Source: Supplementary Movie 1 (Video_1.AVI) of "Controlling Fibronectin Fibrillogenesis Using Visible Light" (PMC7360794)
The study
The authors use atomic force microscopy (AFM) and fluorescence microscopy to study how cultured fibroblasts act on a layer of plasma fibronectin coated on a flat surface, and what imaging conditions do to that process.

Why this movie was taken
It is part of the basic description of cells on fibronectin, using a method that needs no fluorescent label. Individual fibroblasts were seeded for about 1 h on mica coated with a homogeneous layer of unlabelled human plasma fibronectin, then scanned continuously in contact mode in serum-free medium at 37°C. The legends call the cells mouse embryonic fibroblasts (MEF); the Methods name rat embryonic fibroblasts for this type of experiment. Single panel, showing the AFM error (deflection) channel: colour brings out edges and surface relief, and is neither true height nor a molecular marker. One image every 3-4 min; the printed clock runs from 0 to 36 min. The field is 10 × 10 µm according to the matching figure.

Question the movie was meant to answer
What happens over time at the cell's edge and on the fibronectin-coated surface next to it?

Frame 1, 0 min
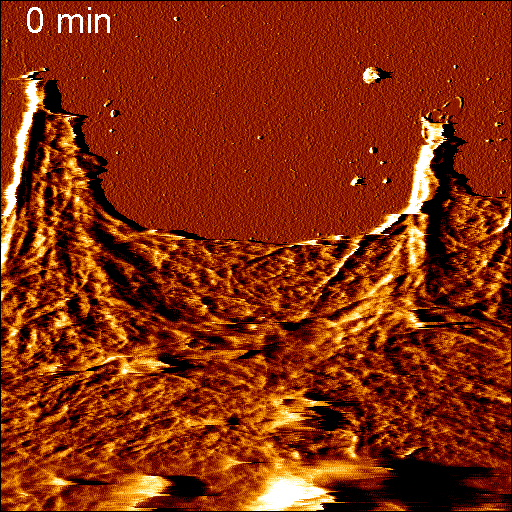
A fibroblast has spread for about an hour on a fibronectin-coated mica surface, and its margin is now held at discrete anchor points with tension between them. Two narrow projections reach onto the coating, and the edge between them curves inward as a smooth arc. In other adherent cells, this shape arises where actomyosin contractility pulls in the edge between integrin-based adhesions; here the adhesions are inferred, since nothing is labelled.

Fibroblast integrins bind fibronectin and couple it to actin. Pulling through that link can stretch and shift fibronectin dimers, expose self-association sites and draw them into fibrils. The experiment asks whether the cell remodels the coating this way as its edge advances or withdraws.

The tip presses the soft membrane onto the cortex, so the cell surface shows a dense fibrous mesh, probably largely actin, with bundles converging into both projections as expected for force-bearing cables. The thicker, softer cell body lies farther back, where the tip tracks poorly.

The coating beyond the edge is mostly even, with scattered particles and no extended fibrils. The exception is a small loop at the tip of one projection, which could be early displaced fibronectin or membrane left by a retracting edge. One frame cannot show which way the edge is moving.

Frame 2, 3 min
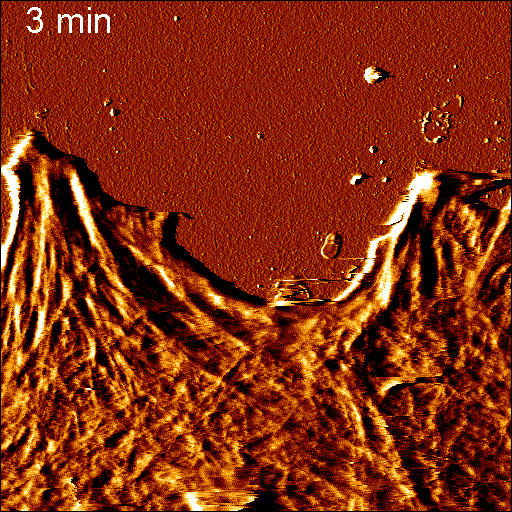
The fibroblast is pulling in its anchor points while the edge still pushes out elsewhere. Both projections and the middle of the arc have withdrawn by about 1 µm in 3 min, while particles on the coating stayed in place, so this is cell movement and not stage drift. Thicker, straighter bundles now fan into both projections, consistent with actomyosin contraction overcoming weakened adhesions, although scanning forces could also help detach the edge. A square flap on the flank of one projection and a low sheet beyond the other lie about 0.3-0.5 µm ahead of the earlier edge. These are probably brief lamellipodial protrusions.

Most of the newly uncovered fibronectin is even, so the cell's passage has not altered it everywhere. The changes are local. An irregular ring with a raised rim and a smooth interior lies where one projection's tip sat, and may mark an adhesion that pulled fibronectin off the mica and piled it at the rim. An oval beside the arc has the relief of a raised, nearly flat patch, so membrane left behind or gathered fibronectin fits it better than a cleared hole. A rougher patch lies beside it. The original loop stayed behind beside the larger ring, showing that it is bound to the substrate. Apart from one or two short, faint lines near the first projection, no fibrils are visible yet.

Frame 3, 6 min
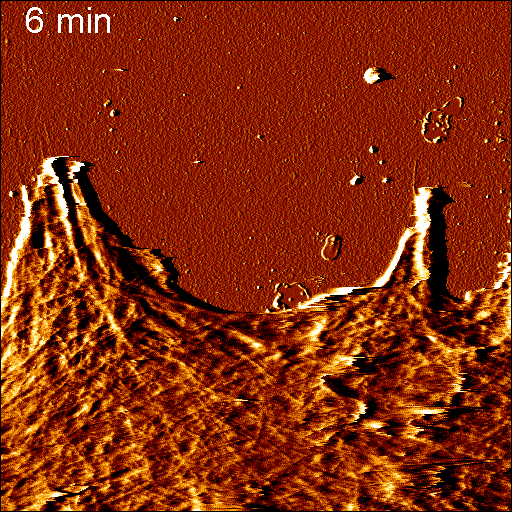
The fibroblast keeps withdrawing, but unevenly, as if anchor points were failing one by one. The broad sheet beside one projection has pulled back about 2 µm, while that projection's tip retreated only about 0.3 µm. What remains is a narrow, steep spike, probably held by a surviving adhesion while contractility empties the cytoplasm around it. The other projection's tip has slipped about 0.6 µm, and the flap on its flank has drawn back by about 0.7 µm, so that protrusion was brief. The arc between them has nearly stalled.

The rough patch beside the arc is now a clear irregular ring with a smooth interior, so its earlier raggedness was partly scan disturbance. The rings and the raised oval keep their shape and position after the cell leaves, so they are fixed to the substrate, whether they are altered coating or adherent membrane. Most fibronectin newly bared beside the spike is even, supporting local, adhesion-scale remodelling. A straight line about 0.5 µm long now runs out from the spike's tip, and fainter ones lead out from the other projection, over ground that the cell has just left. They could be first thin fibrils drawn along the direction of pull, or membrane tethers.

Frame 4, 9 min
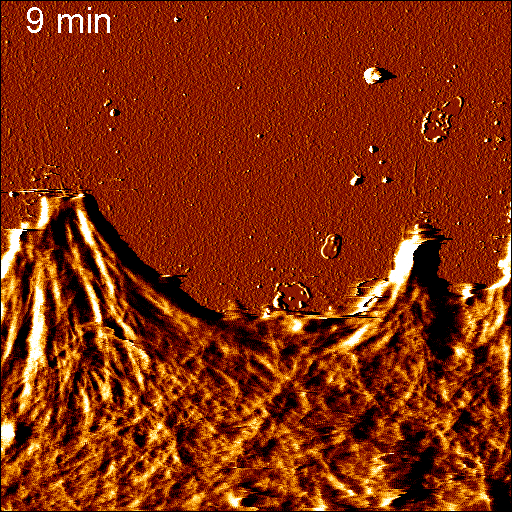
The fibroblast is now slipping at both main anchor points. The spike that had held out slips back about 0.7 µm, as does the other projection's tip, while the middle of the arc barely moves and the edge beside the spike gives way by about 0.4 µm. Both tips and a small flap on the spike's flank look streaked, as if loose enough for the scanning tip to drag, so the probe may be helping them detach.

Longer, thicker straight bundles run into the first projection, and one lines the spike's flank. This suggests that contractile actin is gathering toward the remaining adhesions, although draining cytoplasm could also expose existing cables.

The faint line ahead of the spike stays where it was as the tip recedes. It is therefore attached to the substrate, which weakens the idea of a free membrane tether, though a thin fibril or a membrane residue both remain possible. Faint lines and wisps of material also lie where the other projection withdrew, without a clear ring. The older rings largely persist.

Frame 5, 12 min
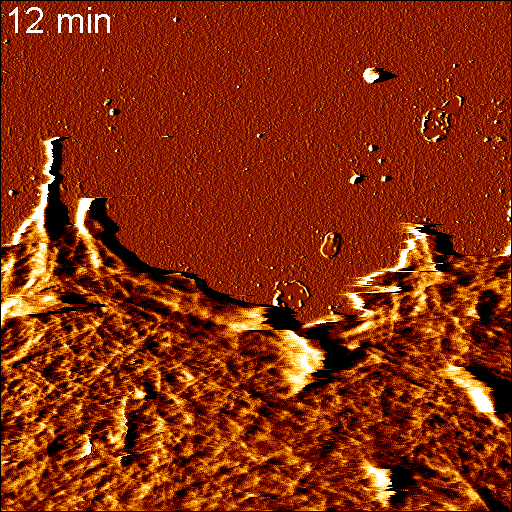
The fibroblast stops its overall withdrawal and starts to re-extend in places. The first projection splits into two prongs with bare coating between them. One prong holds near the old tip, while the other reaches about 1.1 µm beyond it, into ground just vacated. This could be filopodium-like actin growth, or a flexible strand that the scanning tip had pushed aside and that has now recoiled. The far side of the spike advances by 0.5 µm or more, while its tip stays put, so both anchors still hold after their earlier slip.

The thick bundles behind the first projection give way to a finer, criss-crossed mesh, suggesting that tension there has dropped and actin is being redistributed. New raised mounds and folds nearby may be ruffles or slackened cortex.

The rings persist without visible refilling or fibril growth, and the faint line ahead of the spike is still barely discernible. Fibronectin displacement remains a plausible explanation for the rings, but membrane left on the coating is not excluded.

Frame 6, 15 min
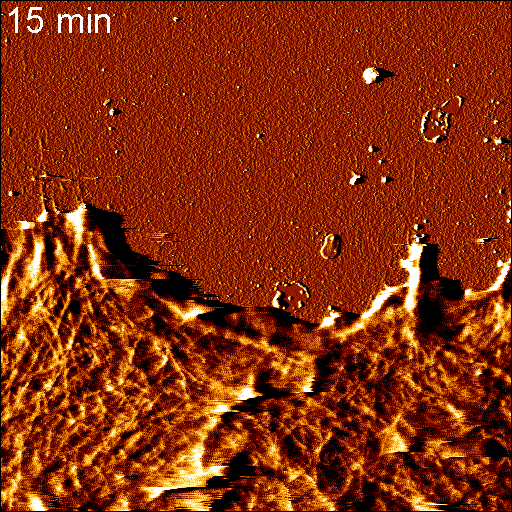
The fibroblast is pulling back at its anchor points while spreading between them, and its retreat now uncovers thin, straight lines. The first projection's long prong withdraws by about 1.3 µm, yet the cell fills the gap between the two prongs and advances about 0.3 µm on either side. Where the prong lay, several fine lines run straight out from the cell, along the direction of pull. They could be fibronectin drawn into nascent fibrils under integrin traction, or membrane retraction fibres. The similar line ahead of the spike still persists, which fits either reading.

The spike loses about 0.4 µm, leaving bead-like material at its old tip, and its near and far flanks draw inward by about 0.5 and 0.5-0.9 µm, so the advance seen there at 12 min was brief. Straight bundles again converge on the first projection, suggesting that tension has returned. A long diagonal ridge has risen across the cell surface, perhaps slack or compressed cortex folding. The rings remain unfilled.

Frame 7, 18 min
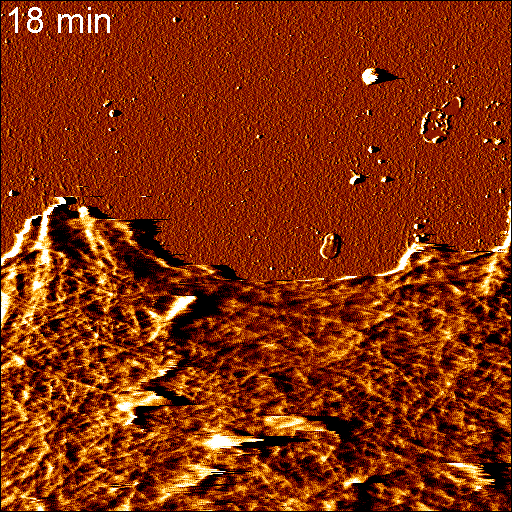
The fibroblast has switched to protrusion between its anchors: the arc advances by up to 0.9 µm, and the edge beyond the spike by about 0.8 µm. The spike's tip barely moves, so the spike has been absorbed as a corner of a broad sheet rather than lost. The low, even front and fine mesh behind it suggest a lamellipodium driven by branched actin, perhaps helped by lower tension. The earlier long ridge has given way to shorter, separate folds, possibly ruffles or slack cortex.

The first projection's prongs have merged into one blunt tip, still served by straight bundles, while its outer flank has drawn back by about 0.6 µm.

The new edge has covered the irregular ring beside the arc, so altered coating does not block advance; the other rings remain unchanged. The strongest line ahead of the first projection has weakened but not vanished, and fainter ones remain. Part of what lay there at 15 min may have been loosely held membrane, while the rest is fixed to the substrate. The line ahead of the spike remains faintly visible.

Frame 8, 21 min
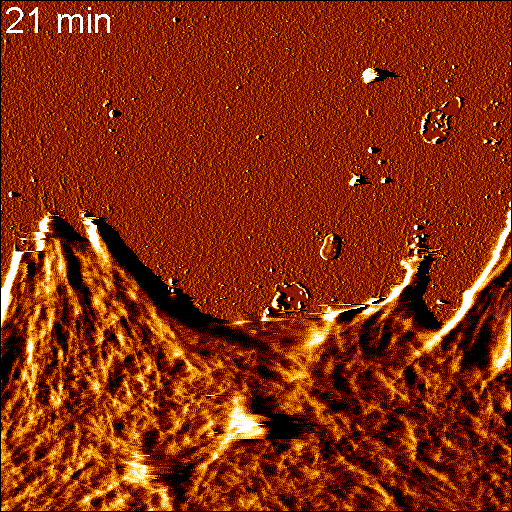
The fibroblast has swung back from protrusion to contraction, erasing the advance seen at 18 min. The arc withdraws by about 0.8 µm and the sheet beyond the spike by up to 1.5 µm, while the spike's tip slips only about 0.3 µm and stands out again as a narrow projection. That contrast suggests that adhesions at the tips outlast the lamellipodium's weaker ones. The first projection splits into two prongs again, and the mesh behind both projections aligns into straighter bundles, as expected if actomyosin tension has risen.

The irregular ring beside the arc re-emerges in place, so its time under the cell neither erased nor refilled it. Its interior now holds a few particles, and fresh deposits lie along the cell margin, perhaps membrane residue.

The fine lines ahead of the first projection stay in place and can be followed onto the strip of coating just bared, along the direction of pull. Lines that hold still while the edge moves are attached to the substrate; nascent fibronectin fibrils or adherent retraction fibres are both plausible.

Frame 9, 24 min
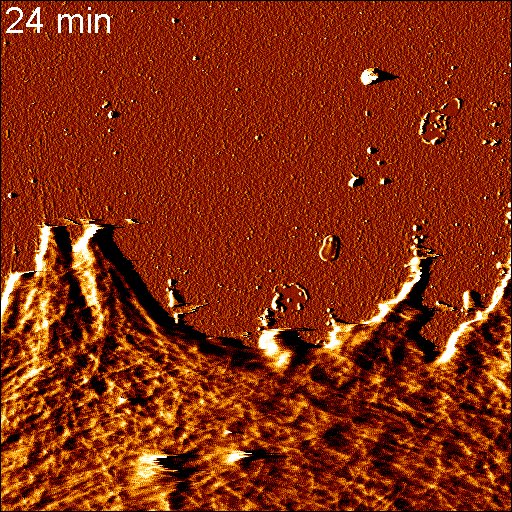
The fibroblast keeps contracting, but its edge now peels back between several small holding points. The arc withdraws by about 0.4 µm and the sheet beyond the spike by about 0.5-1.2 µm, while the spike's tip hardly moves and the first projection's prongs slip only about 0.2 µm as the notch between them deepens. This again suggests that the strongest adhesions sit at the tips.

Bundles near the first projection now curve along the arc, as expected for actomyosin cables bearing tension between anchors. The tall fold in the cell interior has largely flattened, perhaps because the cortex has been pulled taut.

Beaded columns trail from the arc and a new lump lies outside the sheet. Their position at the retreating edge favours membrane left at failing adhesions, although gathered fibronectin could contribute. The irregular ring is now fully exposed, unfilled and keeps its shape. Short lines ahead of the first projection persist, supporting attachment to the substrate without settling whether they are fibronectin.

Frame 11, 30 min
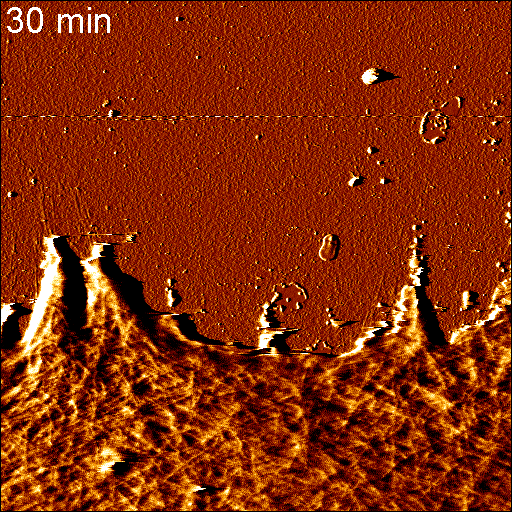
The fibroblast continues to contract, and the spike's anchor has now largely slipped: the solid tip recedes by about 0.5 µm, nearly all of it by 27 min, and narrows to a cone, leaving a beaded strand on its former path. The neighbouring arc withdraws by 0.2-0.6 µm, so adhesions at the tips last only somewhat longer than the rest, less reliably than I suggested at 24 min. The first projection's two prongs slip by 0.2-0.4 µm and become separate, steep ridges as its outer sheet collapses inward. Protrusion has not stopped: between 27 and 30 min the middle of the arc edges forward by about 0.1 µm, with small re-advances beside both anchors.

The arc-parallel bundles have given way to a coarser, criss-crossed mesh with strands fanning into the spike, suggesting that load has been redistributed.

The beads most likely record membrane stretched and broken up during detachment. A small, irregular patch like the older rings is bared at the arc by 27 min, then partly covered again. The older rings persist unfilled. The lines ahead of the prongs stay fixed as the tips recede, and a new straight line appears where the edge beside the spike pulled back, consistent with nascent fibronectin fibrils or adherent retraction fibres. The old line ahead of the spike, by contrast, has faded into the background, perhaps worn away by the repeated scanning or taken apart.

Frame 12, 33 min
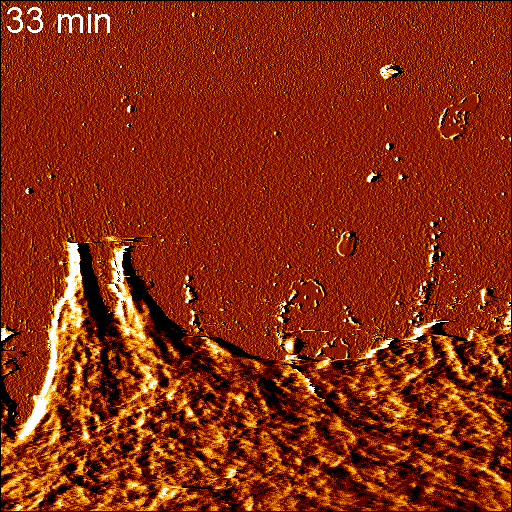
The fibroblast has lost the spike's anchor: its last solid cone recedes by about 0.8 µm and is absorbed into a low, broad edge, leaving a beaded strand along its path. The first projection now probably carries more of the load. Its prongs slip only 0.1-0.2 µm, but the sheet on its outer side collapses, with the edge peeling back by about 1.5-2 µm into a smooth, inward-curving arc. Such an arc suggests contractile actin pulling in the margin where adhesions failed. The re-advance beside this projection was brief, as its shoulder retreats by about 0.4 µm.

The bead columns lengthen toward the cell as the edge recedes, strengthening the case for membrane pulled out and broken up at clinging points.

The small patch at the arc is uncovered again as an irregular, smooth-floored ring, so it kept its form under the returning edge. It was probably made beneath the cell or as the edge let go, but this does not tell displaced fibronectin from membrane left on the coating. The older rings persist, as do the faint lines ahead of the prongs and beside the spike's former path.

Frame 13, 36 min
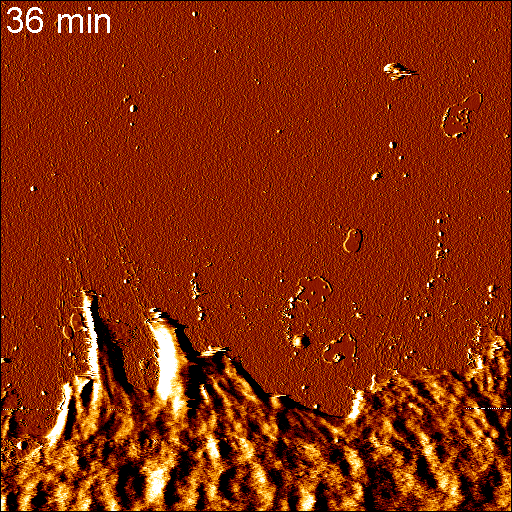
The fibroblast now loses hold along nearly its whole visible front: the two prongs, which had slipped only 0.1-0.2 µm, recede by about 0.9 and 1.3 µm, while the notch between them and the neighbouring arc withdraw by roughly 1 µm. This fits adhesions failing after taking up extra load, with scanning forces possibly helping. A few new small peaks show where the margin still clings. Behind it, the fine mesh becomes coarse ridges running toward the edge, probably contractile bundles or cortex folding as the thicker cell body draws near.

Retreat uncovers straight, thin lines converging on both prong tips along the direction of pull. Flat and continuous, unlike the beaded membrane columns, they favour nascent fibronectin fibrils, though retraction fibres are not excluded. Fainter lines also lie on the ground vacated around the spike's old path. Two small ovals beside the outer prong also emerge; like the first oval, they look like raised, flat patches, so deposited membrane or gathered fibronectin fits them better than cleared coating. A faint ring appears between the prongs, and the arc's small ring is fully exposed. Changes to the surface thus appear where the cell has just been, in local patches and along traction lines, leaving most of the coating even.

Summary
The fibroblast holds its edge at discrete sites, presumably integrin adhesions, while contractile actin pulls the margin inward. It withdrew quickly between 0 and 9 min: both projections retreated by about 2 µm or more, and straight bundles aligned into the first, although a flap and a low sheet briefly advanced at 3 min. Protrusion gained ground at 12 and again at 18 min, when a low sheet advanced between the anchors by up to 0.9 µm. Contraction returned at 21 min and dominated to the end, with small re-advances. The spike's anchor slipped between 24 and 30 min and was lost at 33 min; the first projection's prongs gave way at 36 min. Over the movie the first projection retreated about 4 µm and the arc about 3 µm.

Anchor tips often outlasted the edge between them, but not reliably. This pattern fits adhesions failing as load shifts between them, although bundles are only inferred to be actin and repeated scanning may have promoted detachment. Retreat uncovered smooth-floored rings, raised ovals, beaded residues and thin straight lines on an otherwise even coating.

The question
The movie answers this partly. It shows clearly that the edge alternates between retraction and protrusion, with net retreat (0, 9, 18, 24 and 36 min). It also shows that the vacated surface carries local changes: rings from 3 min, still present at 36 min, and straight lines aligned with the pull, from 6 min at the spike and clearest ahead of the first projection at 36 min. Most lines hold still while the cell recedes, so they are bound to the substrate; the one ahead of the spike faded by 30 min. The authors' closing labels mark such lines as fibronectin nanofibrils. In their companion AFM movie, similar lines remain after the cell has largely left the field, so they do not need a cell holding them. Nascent fibrils are therefore the likelier reading here. The deflection channel still gives neither composition nor true height, retraction fibres are not excluded, and no fibril is seen growing, because formation lay out of sight under the cell.

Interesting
First, the marks are of two kinds. The irregular rings have raised rims and floors smoother than the coating, and one survived being covered by the cell at 18 min; they could be mica cleared of fibronectin, or flat membrane. The ovals look like raised, flat patches, so deposited membrane or gathered fibronectin fits them better than clearance. I am confident in the difference, but not in what either is made of. Height profiles, with labelled fibronectin and a membrane dye, would decide.

Second, beaded strands mark the paths of failing anchors, best seen at 24 and 33 min. In other cells, retraction fibres form local swellings, and an abrupt rise in tension makes membrane tubes bead (PMC9950420). Membrane origin is thus likely; integrin content is a guess. Membrane dye and integrin staining after AFM would test both.

Third, the arc's advance at 18 min coincided with finer mesh, and its later retreat with straighter bundles. In rat embryonic fibroblasts spreading on fibronectin, lamellipodia cycle between protrusion and retraction, and blocking myosin light chain kinase suppresses the cycles (PMC4167701). Pulsing contractility is therefore plausible here, but one cell and one clear reversal make it tentative. Myosin inhibition, live actin and myosin imaging, and unscanned control cells would test it and any probe effect.

